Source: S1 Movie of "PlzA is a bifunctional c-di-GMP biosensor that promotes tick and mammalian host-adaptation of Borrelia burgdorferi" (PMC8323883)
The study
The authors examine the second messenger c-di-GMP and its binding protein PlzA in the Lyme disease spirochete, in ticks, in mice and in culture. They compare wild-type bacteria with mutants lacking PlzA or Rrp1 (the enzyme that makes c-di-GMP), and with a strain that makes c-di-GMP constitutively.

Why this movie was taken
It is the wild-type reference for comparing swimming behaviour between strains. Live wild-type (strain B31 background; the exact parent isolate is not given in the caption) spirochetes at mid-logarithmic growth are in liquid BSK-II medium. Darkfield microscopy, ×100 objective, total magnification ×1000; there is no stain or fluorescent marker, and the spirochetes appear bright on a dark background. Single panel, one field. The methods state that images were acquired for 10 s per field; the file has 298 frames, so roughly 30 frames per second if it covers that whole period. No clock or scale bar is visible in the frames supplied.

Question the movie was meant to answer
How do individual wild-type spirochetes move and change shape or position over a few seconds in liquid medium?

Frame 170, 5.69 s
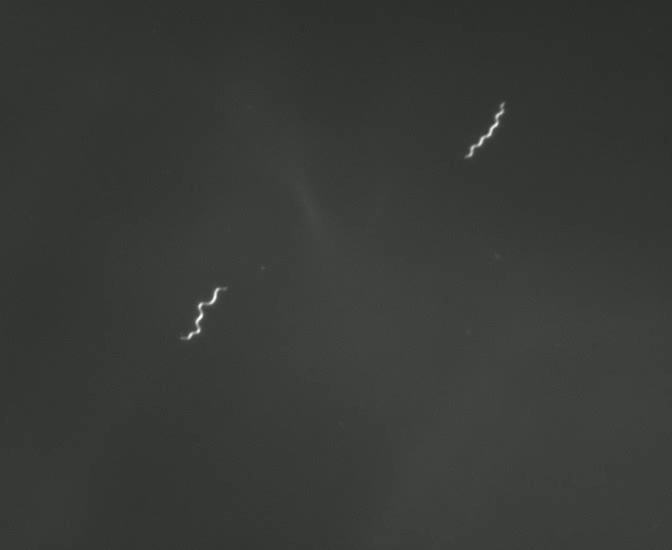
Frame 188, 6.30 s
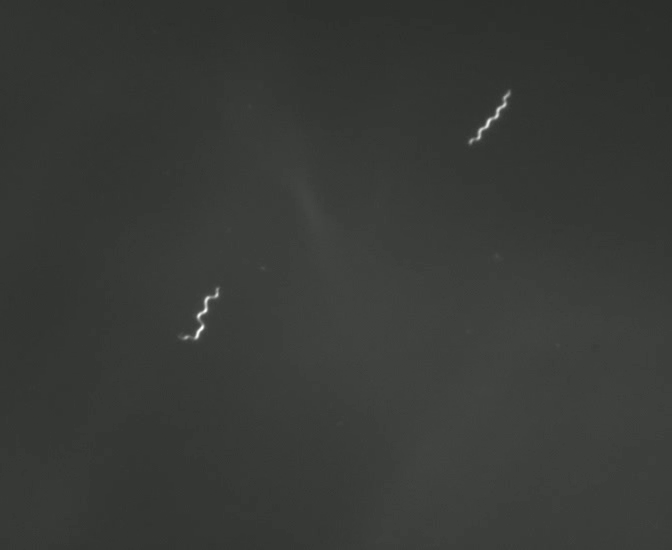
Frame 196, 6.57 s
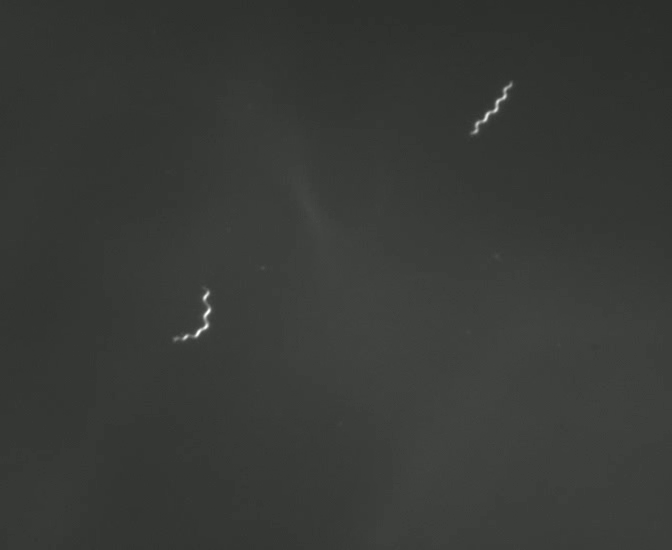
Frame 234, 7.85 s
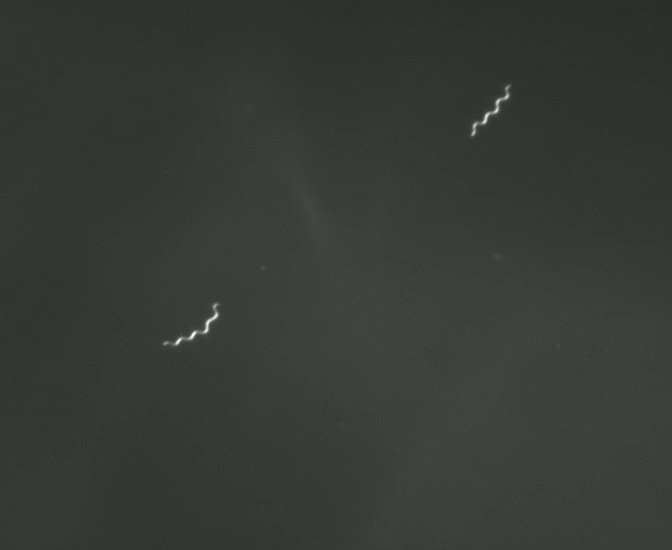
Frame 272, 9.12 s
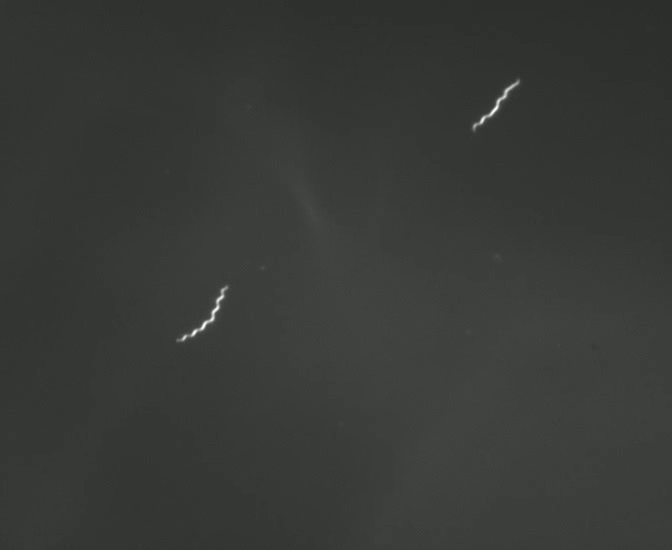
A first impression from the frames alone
The elbow stays nearly fixed in space while the cell slides through it. From 6.57 to 7.71 s the limb toward the far pole lengthens while the limb toward the runner shortens, yet the elbow keeps nearly the same place beside the stationary specks. The bend therefore shifts along the body as the cell advances. This argues against a fixed hinge such as a division site. After the pause the cell slides back along much the same curve by 9.12 s. Inference: the elbow may be pinned by a mid-body surface contact or an unseen obstacle, or the cell may follow its own track because sideways slip is small. A single adhesion moving relative to the body would be a sliding contact, not a fixed tether.

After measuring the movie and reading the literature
Lyme bacterium slides through a stationary bend
In one cell, for about two seconds, a bent Lyme spirochete slid lengthwise, stopped and slid back while its bend stayed almost still in the field of view; what holds the bend in place was not seen.

What is missing comes first: nothing in this movie shows whether the cell touches glass, and the event is one cell, once, with no clear repeat in three other movies.

What is seen is firm for that event. The first reader said a bent spirochete slid through its own elbow. Tracing gave a constant contour (78-84 px). Between 6.70 and 7.47 s the far pole ran out by 12.9 px; the far limb lengthened about one for one (slope 1.29) while the elbow did not follow in the field (slope -0.16). After a pause the pole ran back 13.0 px, with slopes of 0.99 and 0.11. A second estimator agrees. As a test, 20 of the cell's own bent shapes were moved rigidly along its path; their limb slopes stayed between -0.04 and 0.06. A fixed hinge, such as a division site, is therefore excluded for frames 200-268. The pause is not a frozen file.

Some measurements narrow the claim. Before about 6.6 s the bend was still moving through the field, and it stepped about 5 px near 7.5 s. The pooled field slope has a wide interval (-0.19 to 0.80). Whole-shape fits favour rigid motion in 7 of 10 frame pairs; since a shallow arc sliding along itself looks like a rotation, I treat that test as undecided rather than as support.

Why the bend stays put is inference. The far pole was still for 4 s while the other end moved, and the far limb and elbow keep to one track while the near limb swings. I lean to a sliding contact over the far limb (about 45%). But the second cell, which swam earlier, was just as still during the same pause, so stillness alone does not show attachment, and low sideways slip without adhesion is close behind (about 35%). One free cDGC swimmer carried its bend along with it, which favours contact but is a single out-of-focus cell of another strain. The first reader's pin or track-following alternatives thus both remain open.

The source paper compares strains by eye and does not report this. Nearest is a tethered B. burgdorferi running back and forth across a platelet; partial adhesion in mouse vessels is similar. What remains new is the field-fixed bend in one sliding cell. Surface-sensitive imaging with a mark on the body would decide.

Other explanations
1. Low sideways slip without adhesion, the cell following its own track (about 35%). For: one-parameter sliding fits far better than translation on the return, and a second unbent cell sits still without visible attachment. Against: the near limb swings sideways by several pixels, and the S4 swimmer carries its bend along, though it is another strain, out of focus and one cell.
2. An active bend travelling along the body that cancels body motion (about 8%). For: frames 190-198, where the bend travels. Against: must cancel in both directions and through a stop.
3. Unseen obstacle at the elbow (about 6%): not excluded, nothing visible.
4. Body-fixed hinge such as a division site (about 3% for frames 200-268). Against: limb slopes of about 1 versus -0.04 to 0.06 for 20 rigid templates. For: rigid whole-shape fits are as good or better in 8 of 10 pairs.
5. Artefact of drift, tracing, helix crests or frozen frames (about 3%): checked in checks.

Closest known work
Nearest: PMC2237901 (opened in full), Clocking the Lyme Spirochete. B. burgdorferi tethered to a platelet moves back and forth across it, stops at the ends and returns; freely movable ligand-receptor complexes are proposed. Same: reversible lengthwise motion with a pause. Differs: visible platelet, end-to-end crossings at about 27 µm/s, no bend analysed. Left as new: a bend held in the field while about 13 px of an 80 px body slides through it, in one cell with no visible tether.
PMC2408724 (opened in part): back-and-forth translation in mouse vessels attributed to partial adhesion of the middle or lagging part. Differs: in vivo, no bend tracking.
PMC8837006 (opened in part): review of Leptospira crawling by mobile outer-membrane adhesins, slip-less. Differs: other genus.
PMC7921401 (opened in part): adhesin bond kinetics. Differs: no bend.
PMC4667638 (abstract only): sperm 'slither' near a surface; analogy.
Searches cover titles and abstracts of open papers only; none showed a field-fixed bend in a sliding Borrelia.

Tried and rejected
Pause stillness as proof of adhesion: withdrawn, the second cell is equally still. Whole-shape models: do not separate sliding from rigid motion, and rigid wins in 7 of 10 pairs. Pivot at a single point: minimum spread is beside the elbow in frames 203-223 but on the far limb over 190-268. Frozen frames and camera specks: rejected. ΔplzA elbows as repeats: not clear. Micrometre values are not given; the file has no scale bar. Not possible here: direct imaging of contact, a mark on the body, depth.

